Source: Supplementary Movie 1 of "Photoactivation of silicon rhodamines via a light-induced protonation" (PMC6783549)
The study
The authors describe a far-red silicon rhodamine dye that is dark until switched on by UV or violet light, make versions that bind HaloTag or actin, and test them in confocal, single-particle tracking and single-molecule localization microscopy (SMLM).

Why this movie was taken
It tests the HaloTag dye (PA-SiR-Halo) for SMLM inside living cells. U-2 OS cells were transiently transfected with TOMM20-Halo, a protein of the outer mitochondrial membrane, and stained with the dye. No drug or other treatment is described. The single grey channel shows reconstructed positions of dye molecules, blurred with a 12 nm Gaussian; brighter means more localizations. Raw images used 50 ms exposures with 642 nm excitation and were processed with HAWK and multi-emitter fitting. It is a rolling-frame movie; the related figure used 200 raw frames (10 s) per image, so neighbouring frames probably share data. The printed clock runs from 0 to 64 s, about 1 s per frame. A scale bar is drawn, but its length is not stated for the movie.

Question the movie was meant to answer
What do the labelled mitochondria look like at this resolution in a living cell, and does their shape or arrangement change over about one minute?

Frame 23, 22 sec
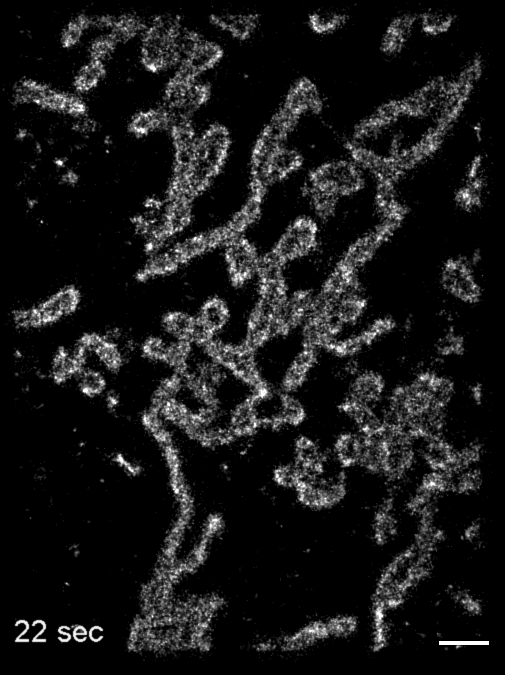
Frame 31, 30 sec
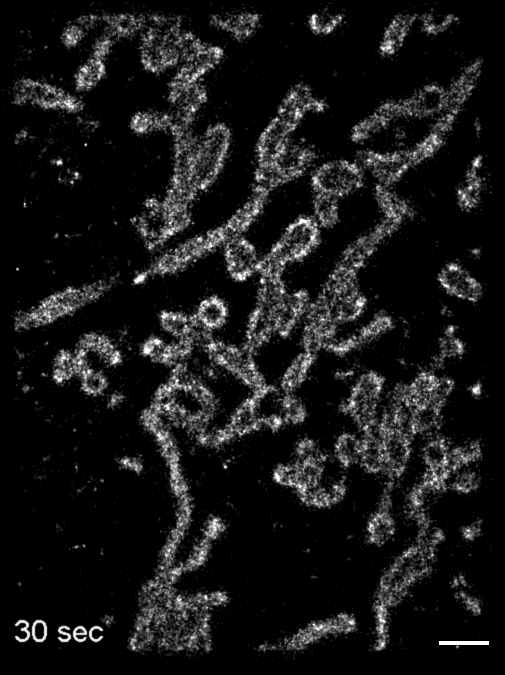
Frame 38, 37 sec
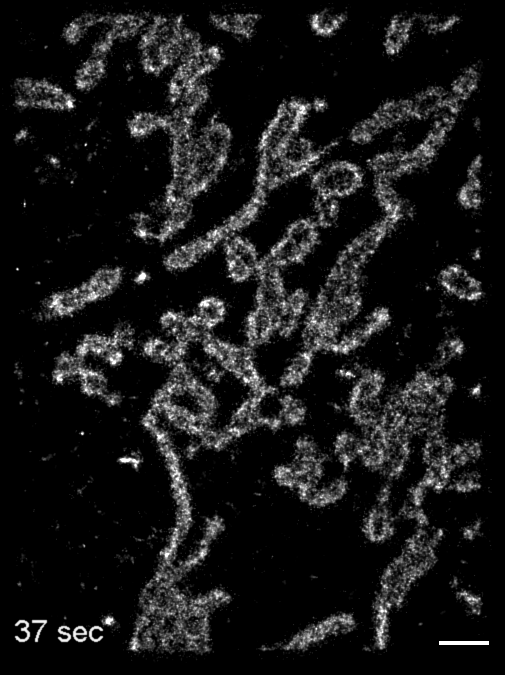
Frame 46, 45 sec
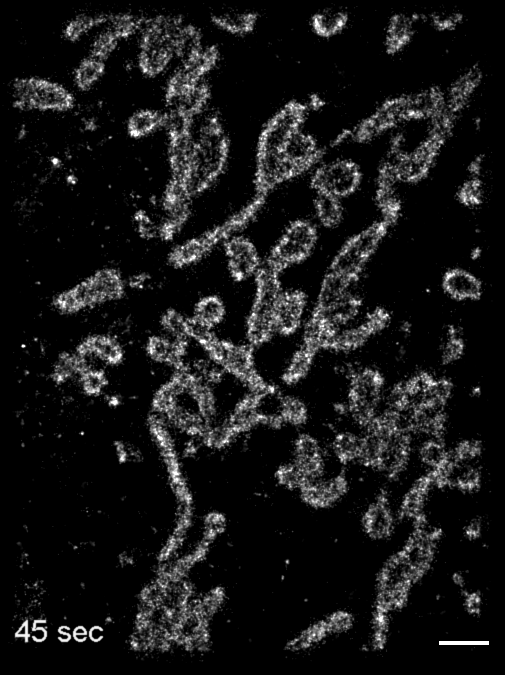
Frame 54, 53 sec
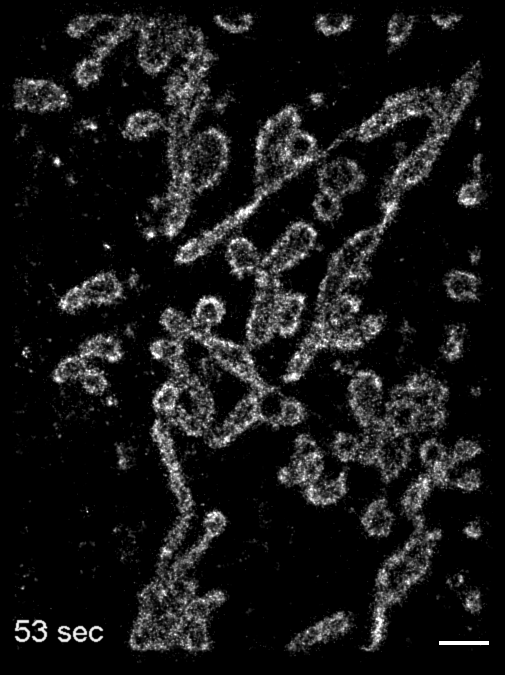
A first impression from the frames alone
A compact TOMM20-bright spot stays behind when the mitochondrial tip withdraws, then disperses. Seen: the tapered tip becomes very bright at about 30-31 s. As the mitochondrion withdraws, a compact spot stays near the old tip position to about 38 s and loosens into a faint patch by 40-42 s. Inference: this could be a small piece of outer membrane pinched off at an anchored tip, like peripheral fission or a mitochondrion-derived vesicle, both known from other work. It might also be a tether point to another organelle. A piece left by mechanical rupture would be a distinct route. Repeated blinking of a few dye molecules, or a passing dye-rich particle, remain possible.

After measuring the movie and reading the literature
A mitochondrial tip leaves a small piece behind
In one living human cell, the narrow tip of a mitochondrion separated in the image as a speck of outer membrane roughly 0.15–0.2 µm across, which stayed nearby, probably to the end of the movie, while the rest withdrew; a second tip in the same cell did much the same.

The tests that would settle the mechanism cannot be run: there is one outer-membrane label, one cell and no focus series. The claim is therefore narrow: two tip events in one cell.

In event 1, the lower-left tip of a long mitochondrion narrows into a bead by frames 19-27. The bead stays nearby while the body withdraws, to about 0.9 µm by frame 64. The first reader was right that a compact piece is left behind. Two details need correcting.

Timing: every image sums 10 s of raw data (correlation agrees). Inverting the sliding sum (synthetic check) shows the neck filled at raw 32-33 s and gone in the next second. Frame 34 shows the gap without inversion. The bright attached tip of frames 25-33 mixes before and after.

Fate: the piece does not simply disperse. It is isolated in all 16 frames 34-49, shifts 0.15-0.2 µm, and an object 0.15-0.2 µm wide is there at the last frame. I cannot claim unbroken identity. Summed signal falls 60% by frame 53 and then doubles, and in frames 50, 51, 53 and 54 its mask touches the left rod, although a dim gap remains. Change of focus, sampling or exchange with the rod are all possible. Signal exceeds one background speck in all 41 one-second slices after separation, but some hold only one or two. Several positions, displacement and recovery still make a single blinker unlikely.

Event 2, at the top tip, is weaker. The bud separates and stays while the body withdraws, with an empty gap in sampled frames 51-63, but the neck fades irregularly and has signal again in the last two slices. It is visible, unmarked, in Fig. 4c; event 1 lies outside that box. Small compact objects are common in this field, 4-12 per window, and another one that I followed faded almost completely, so the rate and usual fate of such pieces are unknown.

The ordinary explanation is fission or vesicle shedding at a mitochondrial tip. Tail-autotomy fission occurs spontaneously, including in U2OS cells, and can release matrix-free pieces. Live STED has shown vesicle excision, with most protrusions at tips. What remains new is only a 1-s-timed SMLM example. Contents, anchoring, tension and scission machinery are untested, and a thin or out-of-focus link remains possible. Matrix, DRP1, ER and lysosome labels in repeated cells would decide.

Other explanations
1. One or a few blinking emitters (about 3%). Against: several positions in most 1-s slices, displacement, later recovery. For: a few slices hold only one or two speck units, and single-point bursts occur, e.g. near (141, 286) in frames 39-48.
2. Rolling-window ghost (about 3% for the whole finding). A ghost of the old tip would be gone by frame 43; isolated signal continues to 49. It does explain the apparent late detachment and 'loosening'.
3. Passing dye-rich particle (about 5%). Against: it grows out of the attached bead on the neck axis. For: small compact objects are common, 4-12 per window.
4. Thin or out-of-focus link, or a tilted tip (about 15%). Not excluded. Gap is 0-4 grey at frame 35, and a thin tube elsewhere is visible with the same dye, but a thinner one might not be.
5. Late object is new, or received material from the left rod (about 20% for frames after 49 only). Masks touch at frames 50, 51, 53, 54 and signal doubles afterwards; a dim gap persists.
6. Mechanical rupture at an anchor versus protein-driven scission: not distinguishable; no force, anchor or DRP1 is seen.
7. Multi-emitter collapse: can exaggerate compactness (Supplementary Fig. 16d), but does not make a separate object.

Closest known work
NEAREST: PMC10998583 (opened in passages; PNAS 2024). Tail-autotomy fission: a thin tail protrudes and disconnects at the junction or within the tubule, spontaneously, 6.8-10.6% of fissions in a group of lines including U2OS; some pieces are matrix-free outer-membrane vesicles. Same: tip-side separation of an outer-membrane-positive piece in live cells, including U2OS. Differs: there a tail is pulled out first; here the tip narrows to a bead and the body withdraws. No matrix marker here. Left as new: only an SMLM view of two such cases with about 1 s timing for one.
PMC12796351 (opened in passages; neuronal live STED): constricted neck (72 nm), vesicle excision (about 90 nm at one fission site), most protrusions at tips of tubular mitochondria; small mitochondria told apart by further labels. Same: tip site, similar scale. Differs: neurons, multicolour.
PMC13486221 (opened in passages): defines peripheral fission as a daughter of 25% or less of parent length, and summarizes Kleele et al. 2021 on FIS1 and lysosome contact; the Kleele original was not found. Same class by geometry only.
PMC4713473 (opening of abstract only): plant vesicle budding from the tip of an outer-membrane protrusion. PMC7478960 (opening of abstract only): KIF5B-driven tubulation.

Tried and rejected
Blinking of one emitter: tested by slice inversion and counts of positions, unlikely. Rolling-window ghost: explains timing and loosening, not the object. Inversion: synthetic neck timing recovered, slice correlations 0.71-0.91, spot totals r = 0.79, so single-second totals are not interpreted. My claim of a continuous object to frame 65: narrowed after the mask test to frames 34-49 shown, later probable. Third candidate event at (343, 373): it lies between mitochondria and fades almost completely by frame 48, so not counted. Candidate at (128, 344): a diffuse patch beside a mitochondrion, not counted. The panels I plotted for two other compact spots were mostly mis-centred, so they test nothing. Exact molecule number: not possible (saturation, display scaling, HAWK multiplicity).

